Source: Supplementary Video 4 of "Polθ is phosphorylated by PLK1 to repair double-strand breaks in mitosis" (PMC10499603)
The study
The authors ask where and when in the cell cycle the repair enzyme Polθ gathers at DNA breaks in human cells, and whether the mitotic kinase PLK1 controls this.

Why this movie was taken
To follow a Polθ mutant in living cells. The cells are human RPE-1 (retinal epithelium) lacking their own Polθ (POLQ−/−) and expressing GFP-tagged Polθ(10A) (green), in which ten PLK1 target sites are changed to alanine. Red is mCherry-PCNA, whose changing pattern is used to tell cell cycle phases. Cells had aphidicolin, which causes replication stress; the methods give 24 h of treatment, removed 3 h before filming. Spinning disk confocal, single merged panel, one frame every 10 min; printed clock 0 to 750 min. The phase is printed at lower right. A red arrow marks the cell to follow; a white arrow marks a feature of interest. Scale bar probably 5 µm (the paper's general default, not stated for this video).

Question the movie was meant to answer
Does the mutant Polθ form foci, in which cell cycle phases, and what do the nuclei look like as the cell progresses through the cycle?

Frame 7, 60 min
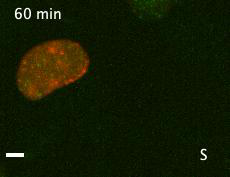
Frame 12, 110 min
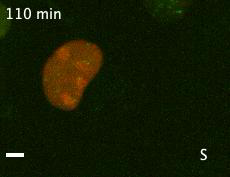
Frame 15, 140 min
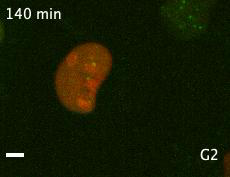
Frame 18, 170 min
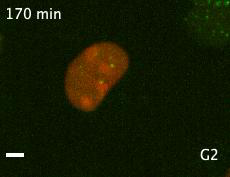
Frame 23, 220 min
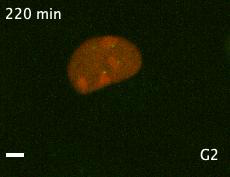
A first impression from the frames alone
A neighbour builds many bright Polθ(10A) foci while the followed cell has only a few weak ones. Frames: a nucleus with almost no mCherry-PCNA enters view, shows a few puncta at 60-100 min and many by 140-170 min. Inference: the PLK1-site mutant can form numerous foci in at least some cells that still have a nucleus, so recruitment outside mitosis may be largely PLK1-independent and vary with damage load, phase or expression. Aggregation is possible. The followed cell alone under-represents this capacity.

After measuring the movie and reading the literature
Mutant Polθ foci in a neighbouring interphase nucleus
One neighbouring nucleus really carries more and brighter dots of the mutant repair enzyme than the followed cell at the same moment, but it seems to drift into view already carrying them, and the paper already counts such dots in non-dividing cells.

Three tests that the claim needs cannot be run: a damage marker, a cell-phase marker for the neighbour, and an untreated 10A movie.

Polθ joins broken DNA ends, and the authors propose that PLK1 phosphorylation lets it gather at breaks in mitosis. The finding says that a neighbour builds many bright foci of the unphosphorylatable mutant while the followed cell has few, and infers PLK1-independent recruitment outside mitosis.

One nucleus supports it: 1 of 5 low-PCNA tracks reaches five spots. Its foci are real. It shows up to 12, against one false spot in 180,000 background pixels, and the pattern persists above chance in three of seven transitions tested. The other four fail, where spots are few or the nucleus is leaving.

The comparison with the followed cell holds at matched times. After removing the red pattern, the neighbour has 1.9-7.1 spots per 1000 pixels in frames 9-20 and the followed cell 1.1-2.6. Earlier, in S phase, the followed cell has a corrected 2.5-7.4, so it is not always poor. My raw counts for it were too generous: at most 10 of 25 spots were green-dominant.

"Builds" is not shown. The visible area grows about fivefold, and over frames 5-20 neither spot density (rho 0.06, p=0.83) nor contrast (rho 0.23, p=0.41) has a trend. With one partly visible nucleus, a modest rise is not excluded.

Aggregation is not excluded. The neighbour has less diffuse GFP than the followed cell, and brighter tracks reach at most three spots, which argues only against a simple expression effect.

The other movies do not reproduce it. In the matched wild-type movie, at least 13 low-PCNA tracks have no example. Neighbours with many more, larger bodies appear in the BRCA2-/- movie. So ordinary cell-to-cell variation is supported by the paper's plot, not by these movies.

The paper supplies the inference. It states that the mutant is recruited in interphase but not mitosis and cites this video. Fig. 3f shows interphase counts with a tail to about 70, Extended Data Fig. 8a shows S-phase foci with and without aphidicolin, and 7k shows that the mutant restores repair in asynchronous cells. PLK1 inhibition leaves interphase foci unchanged but lowers G2 foci in BRCA2-/- cells, so "outside mitosis" is too broad.

What is seen is one interphase-looking nucleus with mutant foci. Its phase, cause and link to damage are untested. Only that unphased example is absent from the text read.

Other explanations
1. True build-up during 60-170 min. For: near-zero spots at frames 4-5, brightest spots at frames 17-18. Against: no trend in density or contrast over frames 5-20. Low power; about 25% as a contributing process, compatible with the best reading.
2. Aggregation. For: no damage marker here. Against: diffuse GFP is lower than in the followed cell, and brighter tracks (G 40-46, also PCNA-positive) reach at most 3 spots. That argues against a simple expression effect only. About 10%.
3. Codec or bleed-through artefact. Against: 1 false spot in 180,000 px, matched patterns in three transitions, green-dominant spots with almost no red. About 2%.
4. G1 nuclear bodies. Against: few 10A bodies in G1; bodies in Videos 3 and 5 are larger and fewer per followed cell. Phase unknown. About 6%.

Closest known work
PMC10499603 (source; opened) is the nearest: same mutant, drug and video, with interphase foci counted per cell. Left as new: only an unphased description of one bystander. PMC12661054 (passages opened): CIP2A-TOPBP1 and mitotic Polθ recruitment; in the passages read it scores Polθ foci in mitosis, not 10A in interphase. PMC11541566 (search result only): POLQ-dependent structural variants form mainly after mitotic entry under aphidicolin.

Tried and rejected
Raw spot counts in the S-phase followed cell: they overstate foci, since at most 10 of 25 are green-dominant. Red-green correlation as a bleed-through test: high even in the neighbour with almost no mCherry, so it reflects the codec. Raw spot count as evidence of build-up: confounded by visible area. Automated bystander counts in Videos 3 and 5: masks included haze and labelled cells.

